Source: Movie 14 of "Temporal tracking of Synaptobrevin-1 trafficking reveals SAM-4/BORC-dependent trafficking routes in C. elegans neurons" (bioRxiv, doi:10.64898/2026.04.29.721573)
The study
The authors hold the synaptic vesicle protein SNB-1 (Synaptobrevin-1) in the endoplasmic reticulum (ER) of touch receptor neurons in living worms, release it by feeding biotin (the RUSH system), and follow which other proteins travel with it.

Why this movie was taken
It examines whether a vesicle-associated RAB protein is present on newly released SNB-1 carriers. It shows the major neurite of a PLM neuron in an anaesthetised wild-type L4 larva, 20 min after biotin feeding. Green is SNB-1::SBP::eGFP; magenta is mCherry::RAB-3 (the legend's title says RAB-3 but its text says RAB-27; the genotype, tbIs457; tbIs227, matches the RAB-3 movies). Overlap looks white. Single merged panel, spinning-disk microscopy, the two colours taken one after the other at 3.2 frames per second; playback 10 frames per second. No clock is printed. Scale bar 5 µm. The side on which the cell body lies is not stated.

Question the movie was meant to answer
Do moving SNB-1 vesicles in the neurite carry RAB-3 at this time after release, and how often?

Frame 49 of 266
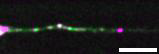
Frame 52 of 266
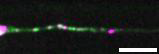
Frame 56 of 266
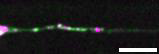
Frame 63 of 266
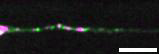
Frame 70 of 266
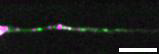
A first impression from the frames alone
Mixed resting foci repeatedly come apart the same way: SNB-1 leaves outward while RAB-3 lags or stays on the large-mass side. The same geometry recurs at independent places. At frames 46-76 an SNB-1 focus with a RAB-3 edge on its inner side splits and SNB-1 departs outward, leaving the RAB-3 spot. At 137-144 SNB-1 leaves the parked site outward and RAB-3 remains. At 144-159 SNB-1 leaves the far focus ahead of the mixed remainder. At 175-182 and in the last frames the cluster has its SNB-1-rich part outward and its RAB-3-bearing part inward. A fixed colour misregistration could mimic this, but the order is reversed in frames 152-160 (SNB-1 on the inner side of the cluster) and in the far focus around frame 129. A possible meaning is that newly released SNB-1 membranes have a stronger outward motor drive, or weaker tethering, than RAB-3-bearing ones. This would be notable because RAB-3 is known to be linked to the kinesin-3 motor through DENN/MADD in other work, which might predict the opposite.

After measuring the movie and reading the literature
One cargo passes through parked RAB-3 spots
What looked like several mixed spots coming apart in the same way in a worm nerve fibre is mostly one newly released cargo that travels outward, pauses where RAB-3 was already parked, and moves on, and in two of four departures RAB-3 moved outward as well.

Two limits come first. The tests that would establish a motor or tether difference (many animals, bead registration, rab-3, aex-3 or unc-104 mutants) cannot be run here. And one measurement goes against simple pass-through: RAB-3 at the parked site falls by 26% when the SNB-1 carrier leaves.

The first reader saw mixed SNB-1/RAB-3 foci coming apart at several places, SNB-1 always outward. The departures are real and not a fixed colour shift: parked foci after frame 80 align within 0.15 pixel, and larger offsets elsewhere differ in sign. But the places are not independent. One carrier leaves x 36-39 at frames 65-75, dwells at x 47-50, sits at the parked site from 109 to 135, and reaches the inner side of the next cluster at about 154. The 'reversed' order at 152-160 is its arrival.

At the parked site RAB-3 was present from frame 1. On arrival SNB-1 rises from 81 to 146 and RAB-3 does not (111 to 109); on departure SNB-1 falls from 151 to 91 and RAB-3 from 116 to 85. So most RAB-3 belongs to the site, while some may have left with the carrier, whose RAB-3 over background is 0-4 before the stop and 10-18 after. Background fluctuation could explain that. At the first site RAB-3 stays unchanged at x 31-34, but a true split is not excluded.

Of four outward departures in this neuron, RAB-3 stayed whole in one, mostly in one, and itself moved outward in two: a mixed packet leaving the parked site at 48-89, and the RAB-3-rich remainder of the far focus at 143-166. That counts against 'RAB-3 lags or stays' as a rule.

Direction needs no special explanation. With 82% anterograde SNB-1 (plotted in S2F), two of two independent carriers go outward by chance 67% of the time. Runs here are 25:5 for SNB-1 and 12:9 for RAB-3, p = 0.057, one neuron.

Among four other movies, one (RAB-27, 20 min) shows SNB-1 leaving a RAB focus outward, and that focus later follows; the two steady-state RAB movies do not show the pattern, and the SNG-1 movie was not scored for it.

The paper reports outward SNB-1 flow and scarce RAB-3 on it, and Fig 3C shows moving SNB-1 with static RAB-3 lines, but not separations. Separate carriers in PLM are known (PMC11081264). What remains is one carrier's stops at RAB-3-bearing sites: seen. Its cause is untested.

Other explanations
1. True splitting with RAB-3 left behind (about 25-30% at the first site, lower elsewhere). For: both proteins share x 37-41 in frames 11-20, and the carrier has 15.4 RAB-3 units there against 3.8 later. Against: RAB-3 at x 31-34 is unchanged by the departure, peaks were already offset.
2. Carrier picks up RAB-3 at the parked site (about 15%). For: no RAB-3 step on arrival, a 26% fall on departure, 9.7-18.3 units afterwards. Against: fluctuating RAB-3 background along that stretch; one event. This is opposite to 'RAB-3 lags'.
3. Stronger outward drive or weaker tethering of SNB-1-rich membranes (about 10%). For: 25:5 against 12:9 runs. Against: p = 0.057 in one neuron, and RAB-3 moves outward in 2 of 4 departures.
4. Fixed misregistration (<3%): parked foci align and the larger offsets differ in sign.
5. Sequential-channel lag (<3%): about 1 px for a mover at 1 um/s (inference), too small for separations lasting many frames.
6. Saturation and compression: weaken the cluster colour order only.

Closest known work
Nearest opened: PMC11081264, same PLM neurons: only a subset of SNB-1 and SNG-1 carriers that leave the cell body include RAB-3. Same: distinct carriers. Differs: steady state, no order of separation. Left as new: only the description of one newly released carrier stopping at successive RAB-3-bearing sites.
PMC9894587 (opened): ER-released SYT1 and SYB2 move mainly anterogradely in cultured neurons; no RAB-3 separation in the passages read.
PMC7873188 (opened): RAB-3 vesicles in worm DA9 pass or pause at the same axonal positions; one colour.
PMC4199485 (opened): SAM-4 affects run length and pausing of RAB-3 vesicles in PLM; one colour in the passages read.
Not opened: Vasudevan et al. 2023, doi 10.1242/jcs.261223, stationary cargo clusters modulate vesicle transport by its title (reference; not found), probably nearer; PMC5716593.

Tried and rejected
Fixed misregistration. Repeated frames: none, minimum difference 3.3 grey levels. Three independent splittings: one continuous carrier. RAB-3 always left behind: outward RAB-3 in 2 of 4 departures. A proven difference in direction: not claimed, p = 0.057. Matching this movie to Fig 3C: not possible. My first version said RAB-3 hardly changed when the carrier left; the step test shows a 26% fall, so confidence was lowered. Could not be run: mutants, bead registration, swapped channel order, blind scoring across animals.

